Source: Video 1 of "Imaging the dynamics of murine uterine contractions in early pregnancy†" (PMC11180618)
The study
The authors remove the whole mouse uterus, pin it in a dish of PBS at the two ovaries and the cervix to mimic its position in the body, and film spontaneous activity of its muscle under a fluorescence stereo microscope. They compare stages of the estrous cycle, early pregnancy and Lpar3 mutants.

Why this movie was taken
It is an example recording from a non-pregnant female at the diestrus stage, with no drug treatment mentioned. One panel shows one horn, cropped from the full view. Red is the tomato reporter (Rosa mTmG allele) expressed by the uterine cells; the authors take local brightening as denser, contracting tissue and dimming as relaxed or stretched tissue, and also follow the distance between upper and lower edges. In the paper's analysis, left is toward the oviduct and right toward the cervix; the movie itself has no such labels. Images were taken every 200 ms for 5 min; this file has about one frame per second (clock 0 to 4:58.8). Scale bar 1 mm.

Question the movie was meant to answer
Does the horn contract spontaneously at this stage, and if so, where do contractions start and which way, if any, do they travel?

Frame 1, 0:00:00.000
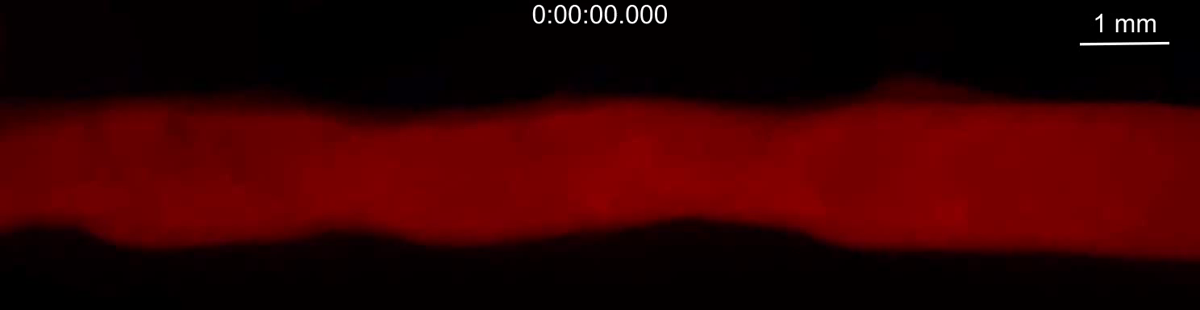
This uterine horn is a muscular tube. An outer longitudinal and an inner circular layer of smooth muscle, the myometrium, surround the stroma and the epithelium-lined lumen. In smooth muscle generally, an action potential opens L-type calcium channels, and calcium-calmodulin activates myosin light chain kinase so that myosin pulls on actin. Gap junctions pass the excitation to neighbouring cells. Circular muscle narrows the tube and longitudinal muscle shortens it. Because the horn is cut off from central nerves and blood supply, any rhythm would have to arise within the tissue, from the muscle itself or from local signals. Diestrus is the progesterone-influenced stage, when coupling and excitability are often thought to be lower, so the experiment asks whether contractions still start, where, and whether they travel.

At this moment the horn has uneven calibre: about 1.6 mm across in the wide segment toward the presumed cervical end, and about 1.3 mm at the waist beside it and at the presumed oviductal end. Tomato is somewhat brighter around that waist, which would fit denser, partly contracted muscle, while the wide segment is probably more relaxed. Fixed anatomy, bending or tissue thickness could give the same profile, so one frame cannot establish active contraction; only change over time can.

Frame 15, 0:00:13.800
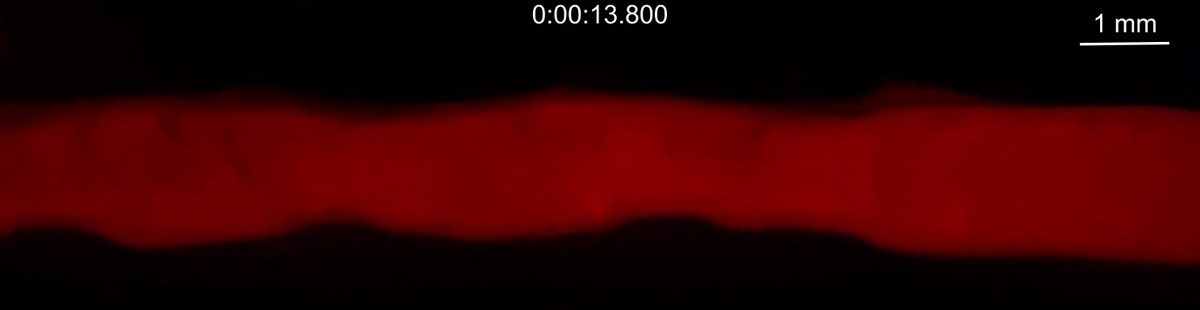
The horn does contract spontaneously in this diestrus tissue: muscle at the cervical side of the waist is being recruited into a contraction that was already under way when filming began. Over 14 s the boundary between the brighter, narrow tissue and the dimmer, wide segment advances about 0.5 mm toward the presumed cervix, at roughly 0.04 mm/s. The wall there narrows from about 1.6 to 1.45 mm while tomato brightens, as expected if circular muscle is shortening. A dark mark in the waist barely moves, so the contracting zone is spreading rather than the tissue sliding along.

Electrical waves in myometrium usually travel much faster, so this creep probably reflects gradual recruitment or slowly building force rather than one freely conducted spike.

Nearer the oviduct, another neck tightens slightly, from about 1.25 to 1.15 mm, without clearly travelling. Two separated sites are therefore active, and neither has an established origin yet.

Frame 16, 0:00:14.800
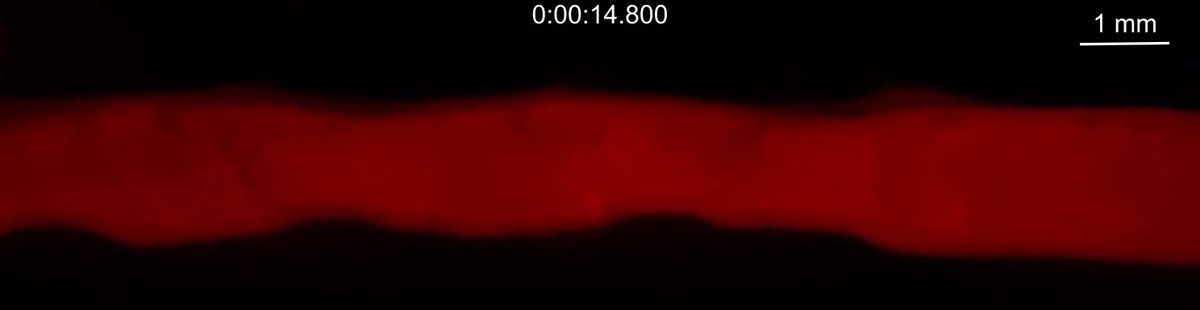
The oviductal half of the horn now begins to lift as one piece, rather than tightening further at its neck. In one second its upper and lower edges both shift by about 0.03 mm, while the neck's calibre stays at about 1.2 mm, within about 0.01 mm, and tomato on its flanks does not brighten. Circular muscle there is therefore holding its contraction without visibly recruiting more wall. The lift is more likely the start of a bend, from uneven longitudinal pull or from uterus outside the view, and surface marks have barely begun to slide.

The cervical boundary shows no clear advance, as expected at 0.04 mm/s, and the wide segment keeps its calibre. In the non-pregnant rat horn, electrical activity has been recorded travelling at roughly 1.6 to 5.4 mm/s (PMC10973447), so excitation that fast would cover millimetres in this interval. The two sites still give no evidence of one shared, rapidly travelling wave.

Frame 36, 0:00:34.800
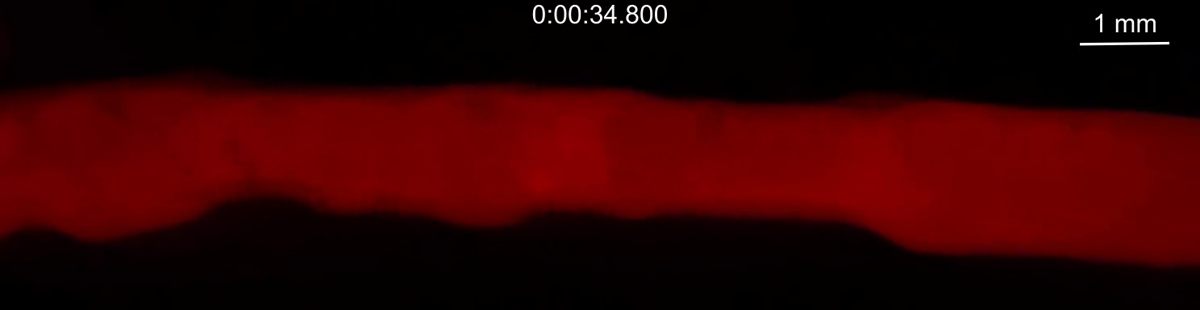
Two movements now overlap: the horn's tissue slides toward the presumed oviduct, and contraction spreads through it. Over 20 s the neck nearer the oviduct moves about 0.8 mm that way, fastest in the first 12 s, but surface marks on either side slide 0.4 to 0.6 mm with it. Only about 0.3 mm is therefore new recruitment. The circular muscle is still passing contraction on, because wall ahead narrows from about 1.5 to 1.2 mm while the neck's former site widens from about 1.2 to 1.35 mm. That gives the neck an oviductal direction, at only about 0.015 mm/s through the tissue.

The waist's oviductal edge follows by about 1 mm, roughly half of it sliding, and its bright tomato band moves little more than the tissue does. The boundary with the wide segment advances about 0.3 mm cervically, against a slight slide the other way. Measured against the tissue, the waist is lengthening about equally in both directions, suggesting but not proving an origin within it. The shared slide probably comes from longitudinal muscle nearer the oviduct, or from pull outside the view.

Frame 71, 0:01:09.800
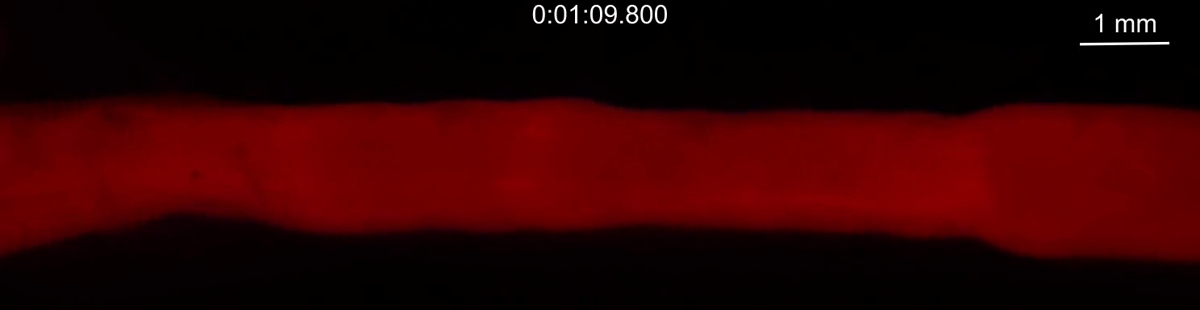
The two circular contractions now behave differently: the cervical front keeps recruiting wall, while the waist's oviductal edge mostly rides on sliding tissue. The tomato boundary with the wide segment creeps at first, speeds up to about 0.04 mm/s near one minute, then slows, covering roughly 0.9 mm. Wall it has overtaken narrows from about 1.65 to 1.4 mm. The waist's oviductal edge and its tomato band shift by no more than about 0.5 mm, close to the 0.4 mm slide of a neighbouring surface mark, so little new muscle joins there. The waist stays near 1.3 mm, suggesting circular muscle there holds sustained tone.

The other neck moves about 0.9 mm toward the presumed oviduct, although a mark near it ends where it began after sliding about 0.25 mm out and back. Successive muscle is therefore being recruited, at about 0.03 mm/s. The neck also becomes slightly shallower, from about 1.17 to 1.23 mm, and the bulge ahead flattens mainly in the last 10 s. This contraction is probably weakening or spreading out. Uneven front speed probably reflects local differences in excitability or coupling, though resistance from displaced luminal fluid could also contribute.

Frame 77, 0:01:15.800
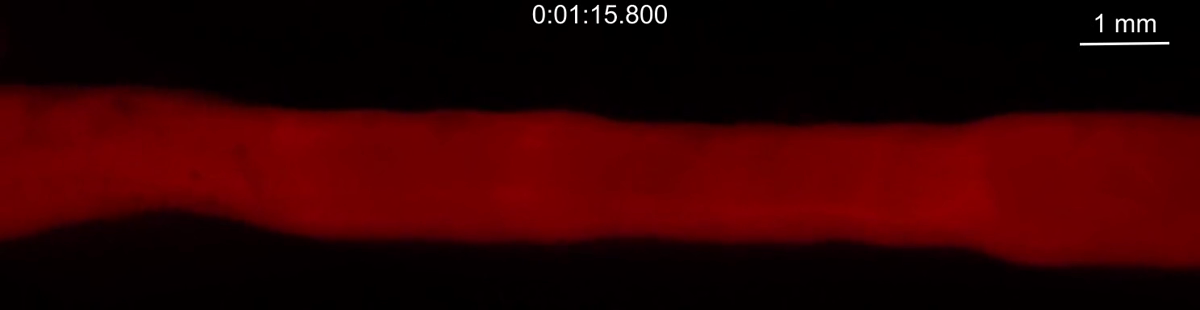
The horn now mainly bends while its circular contraction pattern largely holds. Over 6 s the waist and neighbouring segments shift sideways together by 0.1 to 0.15 mm, while the presumed oviductal end swings the opposite way by about 0.2 mm. The horn pivots beside the oviductal neck, where this sideways movement falls to zero. Because opposite edges travel together and calibre changes little (waist still near 1.3 mm), this is not fresh narrowing. Uneven longitudinal muscle pull could tilt the horn between its pins; pull from uterus outside the view or passive recoil are also possible.

The tomato boundary at the cervical front barely advances, extending its slowdown into a near pause, and the wide segment stays open. The oviductal neck's lower indentation shifts about 0.15 mm farther toward the oviduct, but the tilt could produce much of that, and the neck itself slackens slightly. The waist stays narrow as its front stalls, so its muscle probably sustains force without recruiting much new wall.

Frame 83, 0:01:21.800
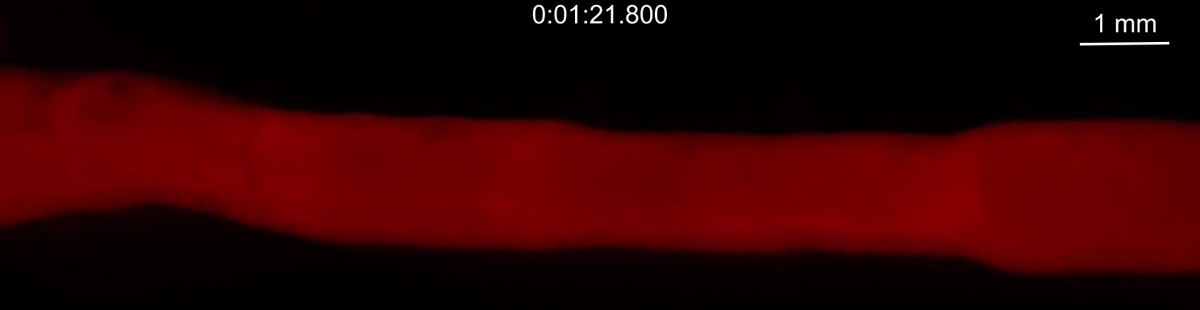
The horn keeps bending at a fairly steady pace, while its circular muscle recruits little new wall. Over 6 s the oviductal end swings almost another 0.2 mm, and the waist and wide segment move about 0.1 mm the opposite way, still pivoting beside the oviductal neck. Calibre barely changes in the waist (about 1.3 mm) and wide segment (about 1.7 mm), so the waist probably still holds tone. On the oviductal flank of the neck the wall opens a little, so muscle there may be easing.

The cervical tomato boundary no longer just pauses: it shifts back slightly, by less than 0.1 mm, toward the oviduct. The waist's oviductal edge and the waist marks slide about 0.1 mm the same way, so the contracted segment is probably being drawn along as a unit rather than relaxing at its front. A mark near the oviductal end hardly slides, so the tissue between shortens by about 0.1 mm. Longitudinal muscle could do this, though tilting could foreshorten the tissue.

Creases deepen on the convex oviductal shoulder, perhaps from local muscle shortening, although a change in focus could sharpen them too.

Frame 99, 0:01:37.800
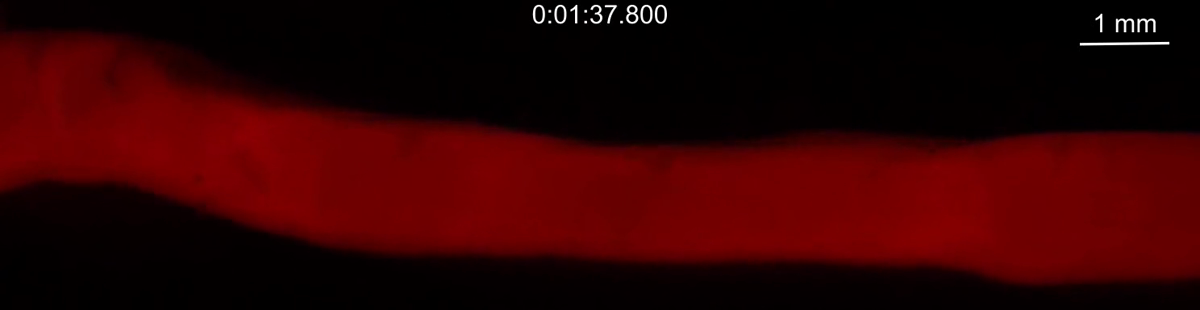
The oldest contraction near the oviduct is now letting go, and the cervical front is losing strength. Circular muscle in the oviductal neck relaxes, opening from about 1.3 to 1.4 mm at its narrowest, with similar widening on both flanks. The lower indentation there appears to shift far toward the oviduct, but the wall is opening, so the bend rather than new recruitment probably produces that shift.

At the cervical front the boundary beside the wide segment stays in place while its tomato contrast softens, so the front has probably stalled. From about 1:27 the waist seems to bulge on its upper side behind this front. That bulge is mostly a dim flap, probably attached mesometrium turning into view; the bright wall itself widens by only a few hundredths of a millimetre, so relaxation there is slight at most. The waist's oviductal step slides about 0.3 mm toward the oviduct together with nearby marks, which again needs no new recruitment.

The oviductal end swings about 0.3 mm in the first 8 s but only 0.1 mm in the next 8 s, so the bending pull is probably nearing balance. Marks at the oviductal end and in the waist draw about 0.2 mm closer together, as expected if longitudinal muscle is shortening the concave and convex sides unequally.

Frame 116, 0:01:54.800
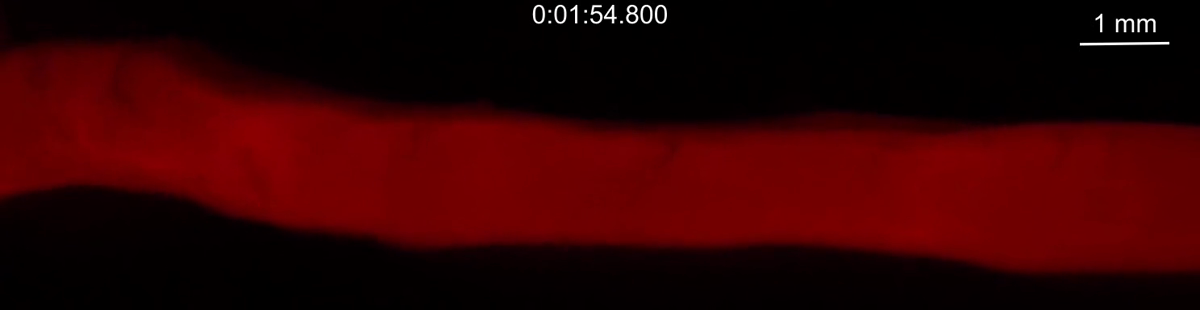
One contraction dies as another sets out. On the cervical flank of the oviductal neck, circular muscle is recruited toward the presumed cervix: a faint tomato step that has been standing there starts to move near 1:45 and advances about 0.8 mm by 1:55, at roughly 0.06 to 0.08 mm/s. A surface mark just ahead slides only about 0.15 mm the same way, so most of this travel is new recruitment. Narrowing is still slight, from about 1.54 to 1.49 mm behind the step, with the lower wall drawing in. Its direction is opposite to that of the neck's first contraction, and the neck itself has relaxed to about 1.45 mm.

The cervical end of the sustained contraction lets go. Circular muscle in the last narrow collar beside the wide segment widens by about 0.07 mm, and the sharp tomato boundary there fades into a gradient, so this front dies out without travelling farther. The middle of the waist still measures about 1.3 mm, so tone persists there.

The horn also straightens. After holding nearly still, its waist starts to lift around 1:48, and in the last 3 s the waist rises and the oviductal end drops by about 0.1 mm each. The abrupt timing suggests that the uneven longitudinal pull is released or countered by new pull, though uterus outside the view could drag it.

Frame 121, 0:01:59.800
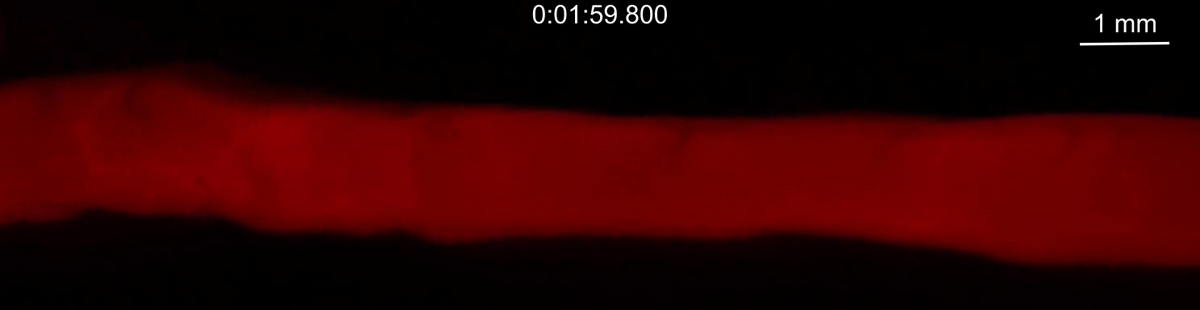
The horn straightens further while circular muscle beside the oviductal neck recruits more wall toward the presumed cervix. Over 5 s the oviductal end drops about 0.35 mm, faster than in the last interval, and the waist rises about 0.1 mm, so the bend largely flattens. The steady speed suggests a continuing longitudinal pull or release of the earlier uneven one, though uterus outside the view could contribute.

The tomato step on the neck's cervical flank sharpens and moves about 0.3 to 0.4 mm cervically, with a small notch along its lower edge. Wall it overtakes narrows from about 1.45 to 1.38 mm. A mark in the waist slides the same way by roughly half as much, so sliding explains part of the shift but probably not all. This strengthens the earlier suggestion of a fresh contraction reversing the neck's original direction.

The middle of the waist stays near 1.3 mm, still holding tone, and the cervical front shows no renewed advance.

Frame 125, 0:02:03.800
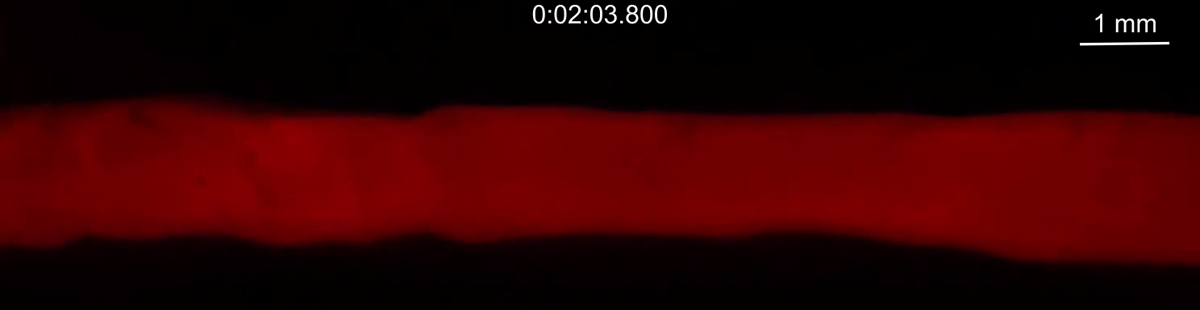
The circular muscle on the cervical flank of the oviductal neck now forms a definite contracted ring, and it is moving toward the presumed cervix. The lower notch deepens and advances about 0.3 mm in 4 s (roughly 0.07 mm/s, faster than the early fronts), and a matching step appears along the upper edge. Wall reached by the ring narrows from about 1.42 to 1.32 mm, while the adjacent cervical wall stays near 1.5 mm. The waist mark hardly shifts this time, so new recruitment explains this better than sliding.

The oviductal side drops almost another 0.3 mm with little calibre change, continuing the straightening at a similar pace. It hinges near the ring, perhaps because longitudinal muscle there pulls unevenly. The dark spot and the oblique dark streak beside it keep their places while both edges and the surface marks move past them, so they are probably debris in front of the horn rather than tissue, and they cannot serve as landmarks.

The waist holds near 1.3 mm, and its cervical front remains inactive.

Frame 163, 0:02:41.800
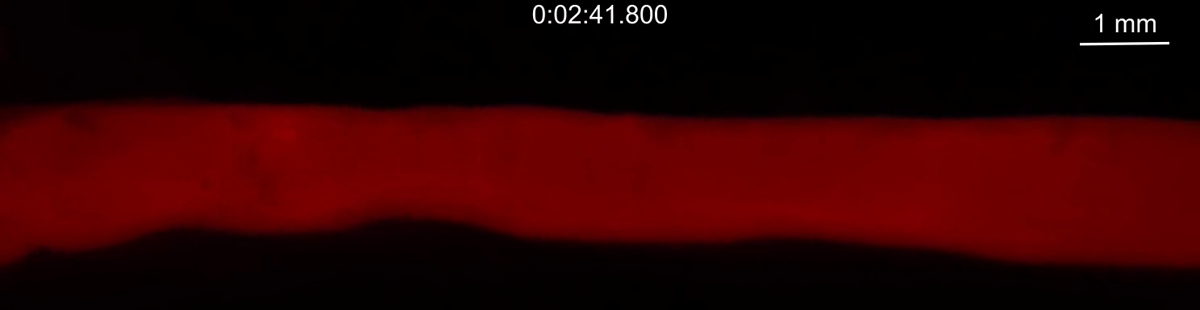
The new cervix-directed contraction slows, tightens and then stalls well short of the waist. Its tomato step advances about 0.7 mm by 2:29, at roughly 0.03 mm/s, then fades into a gradient. Circular muscle in the ring still narrows from about 1.3 to 1.2 mm and holds there, so force seems to outlast recruitment, as at the cervical front before. Its narrowest point ends about 0.2 mm nearer the oviduct, probably carried by tissue, which slides a similar distance.

As the ring squeezes, the horn around it lengthens. A surface mark at the oviductal end slides about 0.6 mm toward the oviduct and a waist mark only about 0.3 mm, so the tissue between them stretches by about 0.35 mm. Circular narrowing probably pushes wall lengthwise, as tissue of nearly fixed volume would respond, and the longitudinal muscle must be slack enough to yield; pull from beyond the view could add. The oviductal end widens from about 1.45 to 1.6 mm, perhaps with displaced fluid, and a shallower neck persists beside it.

The horn arches at the ring until about 2:23, then flattens as the oviductal side rises, so its uneven longitudinal pull has probably reversed or eased. The waist, now nearer 1.35 mm, may be starting to lose tone.

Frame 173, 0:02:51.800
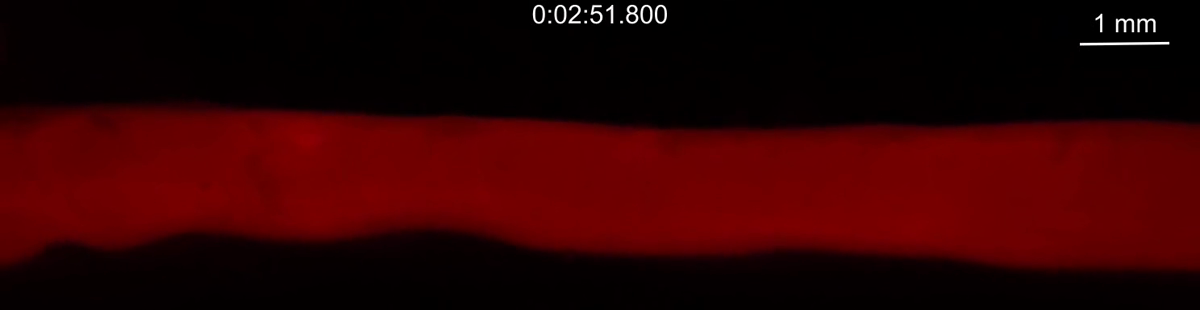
The horn now mostly moves along its own length, with its circular contractions carried along rather than travelling. Surface marks slide toward the presumed cervix by about 0.3 mm at the oviductal end and 0.1 mm in the waist, and hardly at all beside the wide segment. The horn is therefore shortening, by about 0.2 mm between the first two sites and 0.1 mm beyond. Longitudinal muscle could be pulling, mainly on the oviductal side, but slack passed on from outside the view or foreshortening could look the same. The waist bows sideways by about 0.13 mm as this happens.

The ring's narrowest point shifts about 0.35 mm, somewhat more than the tissue beside it, because its oviductal flank opens from about 1.2 to 1.3 mm while its cervical front recruits nothing new. Its calibre stays near 1.25 mm, so the remaining muscle probably still holds force.

The waist measures nearly 1.4 mm, weakly supporting its gradual loss of tone; longitudinal shortening could also thicken it. At the oviductal end, a small notch in the lower wall deepens by about 0.05 mm, perhaps a local contraction, though folding could produce it.

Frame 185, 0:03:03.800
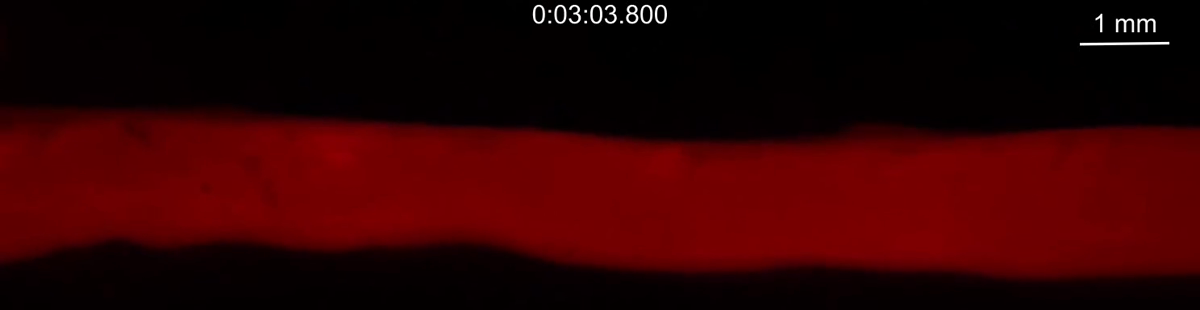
Circular muscle at the oviductal end is now passing a contraction toward the presumed cervix, which supports the earlier notch being a contraction rather than just a fold. The notch moves about 0.65 mm at a fairly steady pace, while a dark surface mark above it slides only about 0.35 mm, so roughly half the travel is new recruitment. Wall at the notch narrows from about 1.5 to 1.4 mm, and the bulge separating it from the next neck shrinks.

Most of the horn continues to slide the same way, carrying the ring by about 0.4 mm. The ring loosens slightly, to about 1.3 mm, so its force may be starting to fade.

The mark beside the wide segment stays put along the horn while one in the waist approaches it by about 0.2 mm, so shortening is concentrated there. Longitudinal muscle may be pulling, or the waist may be compressed by tissue sliding into it. The low bulge appearing on its upper edge is dim and separate from the bright wall, like the flap seen there at the start, so it is more likely attached mesometrium coming into view than slackening muscle or buckled wall.

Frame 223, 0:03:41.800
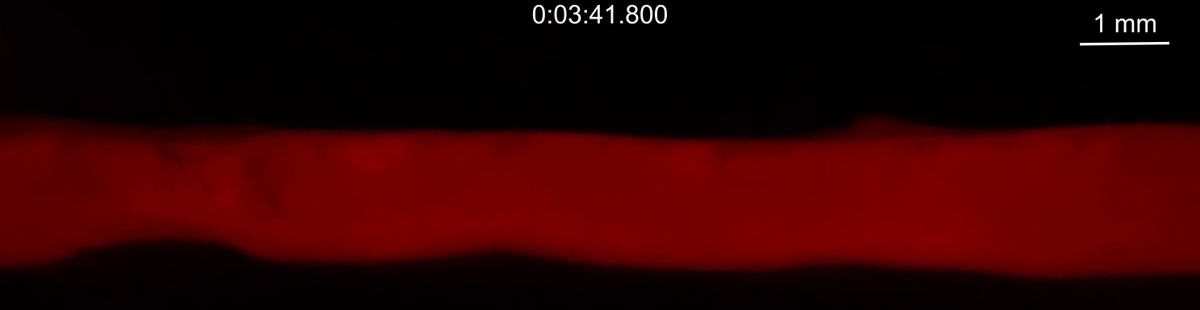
Circular muscle at the oviductal end builds the small notch into a definite contracted ring and keeps recruiting wall toward the presumed cervix. Its leading shoulder travels about 1.2 mm, at roughly 0.045 mm/s at first and then about half that. Surface marks behind and ahead of it slide only 0.3 to 0.4 mm the same way, so about two thirds of the travel is new recruitment. Calibre in the notch falls by about 0.25 mm. The trailing edge moves back about 0.2 mm toward the oviduct against the slide, so this contraction lengthens both ways while muscle behind its front still holds force, as the waist did earlier.

Tomato brightens at the ring's leading side and dims just ahead of it, where the old shallow neck disappears; that wall is probably relaxed, perhaps stretched by displaced fluid.

The older ring drifts cervically with the tissue and loosens to nearly 1.35 mm. A waist mark slides another 0.3 mm cervically and one in the wide segment about 0.2 mm, so the shortening between them is slowing. The flap on the upper edge stays in place and sharpens as tissue slides beneath it, as loosely attached mesometrium might.

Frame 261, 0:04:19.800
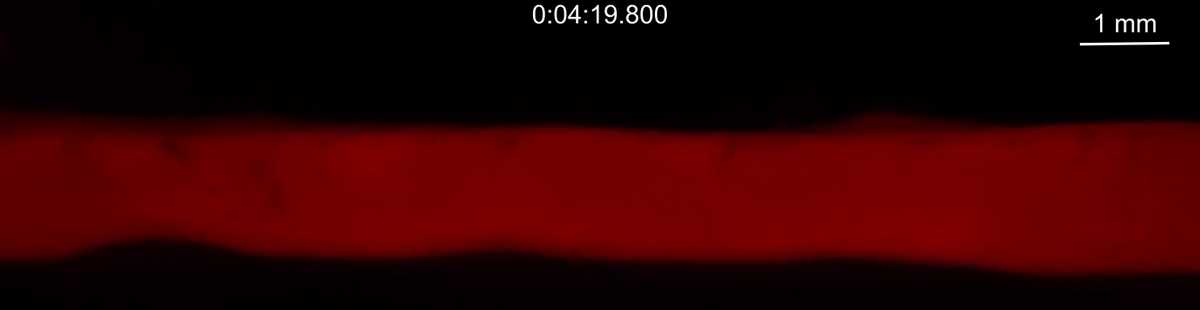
The newest contraction at the oviductal end stalls and begins to let go from its leading side. The steep cervical shoulder of the ring softens into a gentle slope, mainly in the first 17 s, and wall there relaxes by about 0.1 mm. The narrowest part opens by only about 0.07 mm over the whole 38 s, and its lower indentation ends 0.1 to 0.2 mm nearer the oviduct, although a surface mark beside it slides slightly cervically. Circular muscle at the front therefore relaxes first, while muscle behind still holds force. This is the third front to fade within a short distance, which suggests excitation is poorly sustained or passed on; weak coupling or local refractoriness could explain it.

The rest of the horn grows quiet. The older ring remains at about 1.35 mm, the wide segment stays open, and the waist mark moves only about 0.05 mm, so the waist's shortening has largely stopped without yet reversing. Most of the horn lifts by about 0.05 mm as one piece, with no new contraction visible.

